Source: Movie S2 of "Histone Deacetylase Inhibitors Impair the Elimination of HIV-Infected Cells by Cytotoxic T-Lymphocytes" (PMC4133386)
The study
The authors test how three drugs used to reactivate latent HIV (SAHA, romidepsin, panobinostat) affect human T cells, including a cytotoxic T-lymphocyte (CTL) clone specific for the HIV-Gag peptide SLYNTVATL.

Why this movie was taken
It is the SAHA condition of a set that also has untreated and romidepsin-treated CTL. The clone was cultured with 500 nM SAHA for about 20 to 24 h (the paper's sections differ), then mixed in a 3D collagen matrix with human B lymphoblastoid target cells (BLCL) pulsed with the peptide and matched for the presenting HLA allele. CTL are membrane-labelled with Alexa Fluor 555 cholera toxin B (red). Sytox green in the medium stains the DNA of cells whose membranes are disrupted, so dead cells of either type can appear green. Single panel, brightfield with fluorescence overlay. Printed clock in hh:mm, 00:00 to 05:30; 327 frames, so about 1 min apart. Scale bar 10 µm. The treatment is not printed in the frames; it is taken from the caption and file order.

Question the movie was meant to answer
How do SAHA-treated CTL move and interact with target cells, and what happens to the cells they contact?

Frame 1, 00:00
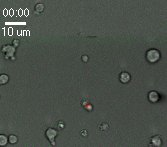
A cytotoxic T cell kills by touch. It crawls through the matrix, and when its receptor recognises SLYNTVATL on a matching HLA class I molecule, it normally stops, builds a synapse and turns its lytic granules toward the target. Perforin then opens the way for granzymes, which trigger target death. Here B lymphoblastoid cells pulsed with the peptide stand in for infected cells. The test is whether a clone exposed to SAHA for about a day can still search, engage and kill. By raising histone acetylation, SAHA changes expression of many genes and could weaken any of these steps, or the T cell's own survival.

At the start, one cell carries clear cholera toxin B label, marking it as a CTL. Its label is concentrated at one part of a small, slightly elongated body, with a pale, unlabelled body against it that could be part of the same cell, debris or a neighbour. A single frame cannot show whether it is crawling. The larger unlabelled cells, probably targets, are mostly round, smooth and separate from it. A lobed cell and a tailed one may be blebbing or changing shape, and small granular bodies may be cell remnants. No cell shows clear Sytox staining, so any later signal can be read against this low baseline.

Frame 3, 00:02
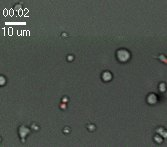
The T cells have not yet engaged a target in any way that can be read here. Labelled and unlabelled cells are all being carried the same way, some much further than others, which suggests that the gel is still settling or flowing. The first CTL's displacement is therefore mostly passive and cannot count as crawling.

The pale body beside that CTL travels and turns with it, and both lobes now show some cholera toxin B signal. This favours a real attachment over chance overlap: either one T cell pinched into two lobes, or two small labelled cells stuck together. Drift between channel exposures could misplace the label, so its position does not yet show polarity.

A second labelled cell has come into view, elongated with a thin process. That shape fits a polarised or tethered CTL, but whether it moves actively is unknown. The large probable targets stay mostly round, and no clear Sytox signal marks membrane loss.

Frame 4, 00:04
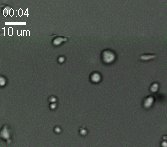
The T cells still show no readable engagement with a target, because gel drift continues to dominate. Most cells are carried the same way again, by unequal distances, as expected if they sit at different depths in unset collagen.

Cholera toxin B label has nearly vanished from both known CTL at once, which points to a missing or weak fluorescence exposure rather than simultaneous loss from both membranes. Identity must be carried over from earlier frames, and the lack of Sytox signal says little about death here.

The two-lobed CTL now appears as two small round bodies divided by a dark gap, favouring two adhering cells or fragments over one pinched cell. The second CTL remains a slender, tapered spindle, consistent with polarity, though its travel mostly matches the drift.

One probable target has become oval beside a smaller cell, without clear contact; it may have deformed or merely rotated. Near the top, a teardrop-shaped cell with a process lies close to where a small round one was, so this could be spreading, refocusing or a different cell.

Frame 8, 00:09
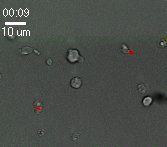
Tracking at least one T cell is now easier: the cholera toxin B label returns by 00:05 and stays, confirming that 00:04 was an imaging lapse. The second CTL holds its label at one end while its spindle shortens and bends, so it is probably polarised and changing shape. Cholera toxin B binds GM1, which in other T cells gathers in the rear uropod. The first CTL keeps its label on its lower lobe, a different direction from the second, so a shared channel offset cannot explain both.

The largest probable target turns from round to angular between 00:06 and 00:07 and puts out a thin protrusion, still present at 00:09. It outpaces its neighbour, perhaps by crawling, but unequal drift remains possible. No labelled CTL touches it, so contact-triggered death is unlikely.

At the right edge, a cell entering view shows overlapping cholera toxin B and Sytox signals: possibly a dead CTL, or a dead cell against one. When it died is unknown.

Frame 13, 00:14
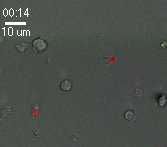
The second CTL is now crawling, with its cholera toxin B label mostly trailing. It rounds up by 00:10, spreads into a wedge at 00:12, then elongates again as it advances into open matrix. Small granular bodies shift far less, so bulk drift cannot explain this path. The trailing label strengthens the uropod reading: probably actin protrusion in front and myosin contraction behind. After SAHA, this T cell can still polarise and search, but it has met no target.

The first CTL keeps its label at the same end and moves little more than nearby debris, so it shows no clear crawling.

The large unlabelled cell covers more than two of its own diameters and reverses part of its course after 00:12, so it migrates actively; the drift-only alternative now looks wrong. It comes beside another unlabelled cell at 00:13, then separates. Both are probably targets, though poorly labelled CTL remain possible. The Sytox-positive cell at the edge stays put, and no new death is visible.

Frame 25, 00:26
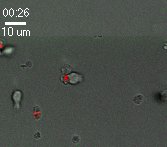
The second CTL has finished its search and engaged a target. It stretches into a long spindle with cholera toxin B at its rear, advances about 20 µm in six minutes by the scale bar, and reaches the round, unlabelled central cell by 00:20. It then shortens and its label stays put, but the contact is not static: between 00:19 and 00:26 the central cell shifts about 9 µm past the CTL, ending up against its labelled end. The CTL may have dragged it, or the newcomer pushed it. Stopping after a fast crawl fits T-cell receptor recognition and early synapse formation, though adhesion alone could also hold it.

A large motile cell, probably the wanderer seen earlier, joins by 00:22, so two possible targets now touch this CTL. The upper one, which is the displaced central cell, looks granular at 00:26, but debris also changes contrast, so refocusing may explain that. Neither shows clear Sytox, meaning no visible loss of membrane integrity yet.

Another labelled CTL enters at the left edge and lies against a bright, elongated cell; brightness alone does not establish death. The first CTL stays put with patchier label, so its health is doubtful.

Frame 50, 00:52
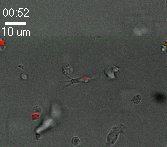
The second CTL keeps both partners within reach without visibly killing either, although its hold on the motile one is now intermittent. That large cell stays against it through about 00:38, pear-shaped by then, and stretches away at 00:40 to 00:41, after roughly 18 minutes of contact. Fine strands still run between the two. The cell then elongates back and touches the CTL again at 00:49 to 00:50, and by 00:52 has shortened away once more. Its repeated shape changes and Sytox exclusion show that it is alive, but contact this brief cannot exclude granule release or later death.

The CTL itself stretches into a thin spindle with fine processes by 00:52, one apparently reaching the round, granular upper cell. That cell also excludes Sytox, so neither lysis nor a productive synapse is established. The cholera toxin B-rich end faces the motile cell, so that cell may be held by the uropod rather than a killing synapse. The thin processes could be retraction fibres or adhesive tethers; drug-related stress is only a guess.

The bright cell at the left-edge CTL has also left, arguing against death there. The first CTL remains stationary while unlabelled cells migrate past.

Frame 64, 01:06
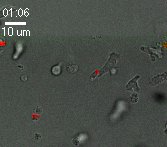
The second CTL has traded partners: it lets go of the upper round cell and holds a motile one, probably the same cell that had pulled back at 00:52. That cell stretches to the CTL again by 00:53 to 00:54 and presses against it for the next several minutes, so each parting has been temporary.

The CTL's process toward the upper cell is gone by 00:57. Its long tail then retracts quickly between 01:01 and 01:06 as the label moves about 6 µm toward the motile cell. Such retraction fits actomyosin contraction after adhesions release, though the partner could also be pulling it. At 01:06 the pair forms one elongated outline whose boundary cannot be resolved, with cholera toxin B near the trailing end. The fine processes therefore look reversible rather than a sign of a dying T cell.

Neither partner takes up Sytox. The upper cell, now beside another round cell, looks fainter and more granular, but focus could explain that. Engagement here still has no visible lytic outcome. The first CTL stays immobile.

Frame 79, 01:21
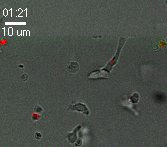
The second CTL is still alive and motile, and it gathers contacts without visibly killing. The pair seen at 01:06 stretches into a long spindle, and its cholera toxin B label advances only about 9 µm in 15 minutes, slower than its early search. Adhesion at both ends may be holding it back. A rounded body caps the front from 01:11 to 01:17. It then passes a seam in the image where cells are cut off, so from 01:18 the front that remains in view is only a stalk and its tip is hidden. The cap could be the earlier partner or the CTL's own front, and its fate cannot be read.

A new unlabelled cell overlaps the rear by 01:13, is joined to it by 01:16 and remains there at 01:21, changing from pear-shaped to a flat wedge. Its shape changes suggest a live cell pulling on the attachment. The label now lies mid-body with a tail behind it, so it is no longer a strict marker of the rear tip.

Neither these cells nor the granular central cell take up Sytox. The first CTL remains immobile.

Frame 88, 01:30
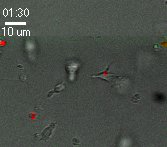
The second CTL has reversed its polarity and pulled back toward the unlabelled cell attached behind it. Its former front thins into a tail while the cholera toxin B label shifts to the contact, reaching it by about 01:24. The tail then snaps back roughly 10 µm between 01:25 and 01:27, probably by adhesion release and actomyosin contraction. The label stays compact at or over the contact, but GM1 position alone cannot show whether a synapse has formed or lytic granules have turned there.

The partner rounds into an oval by 01:25, then the boundary between the two cells is lost. By 01:30 a small star-shaped body carries the label, with fine strands and a granular sheet leading away from it over a blurred cell. That blurred cell is probably a separate one, since it has been approaching out of focus from the side of the granular Sytox-negative body since about 01:21. The sheet may be the partner spreading, so its outcome is unreadable for now. No clear new Sytox signal marks lysis.

A motile unlabelled cell touches the stationary first CTL at about 01:26 and moves on, so that encounter produces no stable engagement. Another cell, out of focus, now obscures the granular central cell.

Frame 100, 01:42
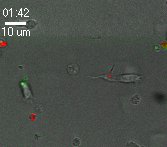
A small unlabelled body beside debris loses its membrane barrier, but apparently not to a T cell. It is round through 01:34, irregular at 01:36 and Sytox-positive by 01:38, with no labelled CTL touching it; the stationary first CTL lies well over 10 µm away. At about 4 µm across, it may be a late-dying remnant. An unlabelled cell then crawls over it and moves on with the signal at its rear. The signal preceded the overlap, so adhering DNA-rich debris is likelier than death of this motile cell.

The second CTL's partner becomes distinct from it again, rounds up by 01:34, then stretches away with a narrow connection by 01:38. It is alive, motile and Sytox-negative, probably pulling on its attachment, though the oval could instead be the CTL's own advancing body. The cholera toxin B label dims here while other CTL stay bright, suggesting local spreading, uptake or defocus. The central cell, unobscured again, remains round and Sytox-negative.

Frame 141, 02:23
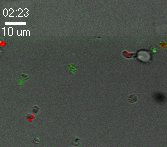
The central cell has lost its membrane barrier, the first such loss here in a cell that the second CTL is known to have touched. Sytox is faint in it at 01:49, fills the cell by 02:03 and persists. Contact began about 00:20 and ended near 00:57, so entry came roughly 50 minutes after release. Such a delay fits granzyme-triggered apoptosis with late membrane failure, and the granularity noted earlier may have been real injury. One contact cannot prove a kill, since spontaneous death is possible, but a similar granular cell never seen touching a labelled CTL stays Sytox-negative.

The second CTL spreads into a branched shape by 01:56, relocates about 13 µm overall and excludes Sytox. Its unlabelled partner extends by 02:09, then is rounded on a narrow neck at 02:23. Rounding alone is not death, and this could be the CTL's own front.

The earlier Sytox-positive debris stays put as the motile cell leaves, confirming that the signal was not that cell's.

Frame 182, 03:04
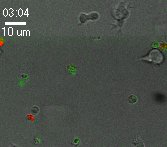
The second CTL keeps hold of its partner for 40 minutes without visible lysis. Their narrow neck shortens by 02:30, bringing the cholera toxin B label against the larger cell, and the pair shifts about 6 µm, trailing a thin process that is probably a retraction fibre. The partner changes from round to lobed and wedge-shaped while excluding Sytox, so it looks alive and may be towing the CTL. The label fades at 02:43, returns, and fades again while the first CTL stays labelled, suggesting defocus or spreading rather than membrane loss.

Sytox now rises faintly in the granular cell never seen touching a labelled CTL, and in small bodies near the bottom. This weakens my earlier comparison: the central cell's death could be spontaneous.

The left-edge CTL gains overlapping Sytox signal by 02:50, so it may be dying, possibly from SAHA, although a dead neighbour could overlap it. Two unlabelled cells arriving at the top touch by 02:57 and part, still changing shape and Sytox-negative.

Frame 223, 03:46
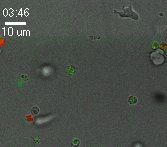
The second CTL has pulled itself onto its target and begun to crawl round it. The tail of the pair shortens from about 03:20 and is gone by 03:36, probably as adhesions release and the cortex contracts. Cholera toxin B label reappears at 03:19, shifts from the tail onto the round cell and stays until 03:34. A small wedge then sits on the round cell's lower rim at 03:36, on its side at 03:40 and at its upper rim by 03:46. The wedge continues from the labelled part, so it is probably the CTL, now too faint or out of plane to show label, while the round body is the target. Contact has lasted at least 90 minutes and the target still excludes Sytox.

The granular cell with no seen CTL contact becomes more strongly Sytox-positive, supporting contact-independent death in this culture. The left-edge CTL's Sytox overlap looks weaker, which makes a dead neighbour likelier than its own lysis. The immobile first CTL, however, gains a faint Sytox signal from about 03:20, so it may be losing its membrane barrier.

A motile unlabelled cell overlaps the first CTL from about 03:36 to 03:45, out of focus, without visible response. A different unlabelled cell rises into view near the dead central cell.

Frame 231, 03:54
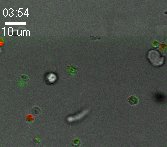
The second CTL is still travelling round its target at the right edge rather than leaving it. The thin crescent that reached the target's upper rim runs down the far side, beside the dead cells there, and by 03:53 to 03:54 lies at its lower rim as a bright, tapered body. The target stays round and excludes Sytox. Circling like this shows a T cell that can still crawl and adhere, but it also means the contact is mobile, so it may not be holding a fixed synapse through which granules could be aimed. The crescent carries almost no cholera toxin B label now, so its identity rests on continuity.

The unlabelled cell that overlapped the first CTL crawls away without a stable engagement. It shortens, swings its front round by 03:49 and stretches again, covering roughly 16 µm in eight minutes. At about 2 µm/min while repolarising and excluding Sytox, it is clearly alive. The first CTL does not follow.

The rounded cell near the dead central cell, unlabelled and newly risen from another depth, pushes out irregular lobes at 03:49 to 03:51 and comes into sharper focus by 03:54. At the left edge, Sytox sits beside the cholera toxin B, further favouring a dead neighbour. No new lysis of a contacted cell appears.

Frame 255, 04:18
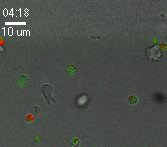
The second CTL remains wrapped on its target, now working along the lower rim. The bright body there broadens at 03:59 to 04:07, and faint cholera toxin B label returns in it at 04:09 to 04:11, which supports reading it as the CTL. By 04:14 to 04:18 it has spread along the lower and outer margin as a flatter crescent. The target, held for about two hours, still excludes Sytox, so sustained contact alone has not produced visible lysis.

The unlabelled cell near the dead central cell spreads by 03:58 into a granular oval with fine branched processes and moves about 6 µm by 04:02. The processes lie at the leading end, so they are probably actin-based protrusions probing the matrix rather than retraction fibres. It then nearly stalls while they turn from the first CTL toward the motile cell, without touching either. It is sharply focused yet has no cholera toxin B signal, so it is most likely a target cell or an unlabelled T cell.

The motile cell shortens, swings round and is rounded by 04:06, probably a pause or travel through depth. Both cells exclude Sytox. The first CTL stays immobile and its Sytox signal persists at the rim, fitting slow membrane failure. A cell passing the left-edge CTL at 04:02 is gone by 04:06.

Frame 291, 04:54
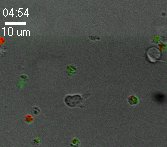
The second CTL is still attached to the right-edge target. Cholera toxin B label gathers in a compact body on the target's lower rim at 04:23 to 04:26. The body then flattens into a crescent around that margin and draws out a long thin process away from the target, probably an adhesion to the matrix. The target stays round and excludes Sytox after more than two and a half hours of contact.

The rounded motile cell was only pausing. It repolarises, comes into focus by 04:30 and migrates about 25 µm in 12 minutes, reaching this pair by 04:42. It narrows along the target's upper side by 04:48 and has gone by 04:50, leaving the CTL's crescent in place, so its contact is brief. It excludes Sytox when last seen.

The unlabelled branched cell keeps crawling, but slowly: about 12 µm in 36 minutes, mostly between 04:24 and 04:36. Its fine processes shift around the body, then gather at the advancing end while the rear stays smooth, which supports actin-based probing over retraction fibres. By 04:48 it has nearly stalled, perhaps from weak traction.

The first CTL remains immobile and its Sytox signal rises further, so it is probably dying or dead. No new lysis follows the encounters seen here.

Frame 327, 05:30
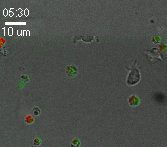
The second CTL probably ends the movie still on its right-edge target. Cholera toxin B shows on the target's margin at 04:55 to 04:57 and again from 05:05 to 05:14, in a small body anchored by three thin processes, the same stretched shape the CTL took earlier. One process retracts by 05:19 and the body flattens once more against the target. The target stays round and Sytox-negative to about 05:25, over three hours after it rounded up beside this CTL. By 05:30 its profile has become star-shaped and granular, from spreading or collapse of the target or the CTL covering it, but without Sytox there is no visible lysis.

The unlabelled branched cell speeds up to just under 1 µm/min, covering about 31 µm net with its fine processes leading. It passes close to the dead granular cell and turns toward this pair. Stalling therefore did not mean lasting loss of traction.

The first CTL never crawled and now carries Sytox at its rim, so it is probably dead. By the movie's end, SAHA has not abolished movement or lasting contact in the CTL that can be followed, but no death is securely CTL-caused.

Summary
A CTL must crawl, recognise peptide on HLA class I, form a synapse and release perforin and granzymes to kill. After SAHA, the clearest motile CTL did the early steps. It crawled with cholera toxin B mostly trailing (00:09–00:20) and reached the round central cell by 00:20. A motile, probable target cell joined by 00:22 and then let go and returned more than once, while the CTL released the central cell near 00:57. It reversed polarity and retracted toward another partner (01:21–01:30). From about 02:13 it stayed beside one rounded target, pulled onto it, and from 03:36 probably crawled round its rim, its label reappearing there at intervals until 05:14.

The central cell became Sytox-positive from about 01:45, roughly 50 minutes after release. Sytox also rose in a granular cell with no seen CTL contact (clear from about 03:04) and, from about 03:20, over the immobile first CTL. Some death was therefore probably independent of killing. The long-held target did not take up Sytox.

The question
The movie answers this partly. At least one SAHA-treated CTL crawled, exchanged contacts, changed polarity and held a target for about three hours (02:13–05:14), while another never moved and probably died. Movement and adhesion therefore persist, but very few CTL can be followed.

The fate of contacted cells is mixed. The central cell lost membrane integrity 85 to 90 minutes after first contact: a possible delayed kill, not a proven one, because the granular cell died without seen contact. The long-held target stayed Sytox-negative throughout. In the untreated movie, a CTL that reached a target at 00:29 was still attached when that target turned Sytox-positive at about 01:36 to 01:44, and other cells died beside a second CTL. Three hours of contact without lysis thus fits impaired killing after SAHA, but one target per condition cannot establish it.

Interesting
First, the CTL seems to circle its target instead of settling (03:36–05:14). Killing needs granules aimed at a stable contact, so SAHA may spare adhesion and crawling yet weaken synapse arrest or granule delivery. Confidence is moderate for the circling, since label is intermittent, and low for the cause; image actin, the centrosome and lytic granules in treated and untreated CTL.

Second, cholera toxin B moved from the CTL's rear to mid-body and then to its contact during reversal (01:06–01:30). GM1 is known to cluster in the tail of migrating T cells [PMC3131241], so partners here may often be held by the uropod rather than a synapse. I am moderately confident; the same imaging would separate the two.

Third, several Sytox-positive bodies, including the granular cell, slowly gain signal in the cholera toxin B channel (mostly after 03:30). Dead cells in the untreated movie do the same, so this is not specific to SAHA. They may bind shed toxin or CTL membrane, or it may be spectral overlap, although the central cell gains less at similar Sytox strength; single-stain controls would decide. In later frames, mixed signal alone cannot mark a body as a dead CTL.

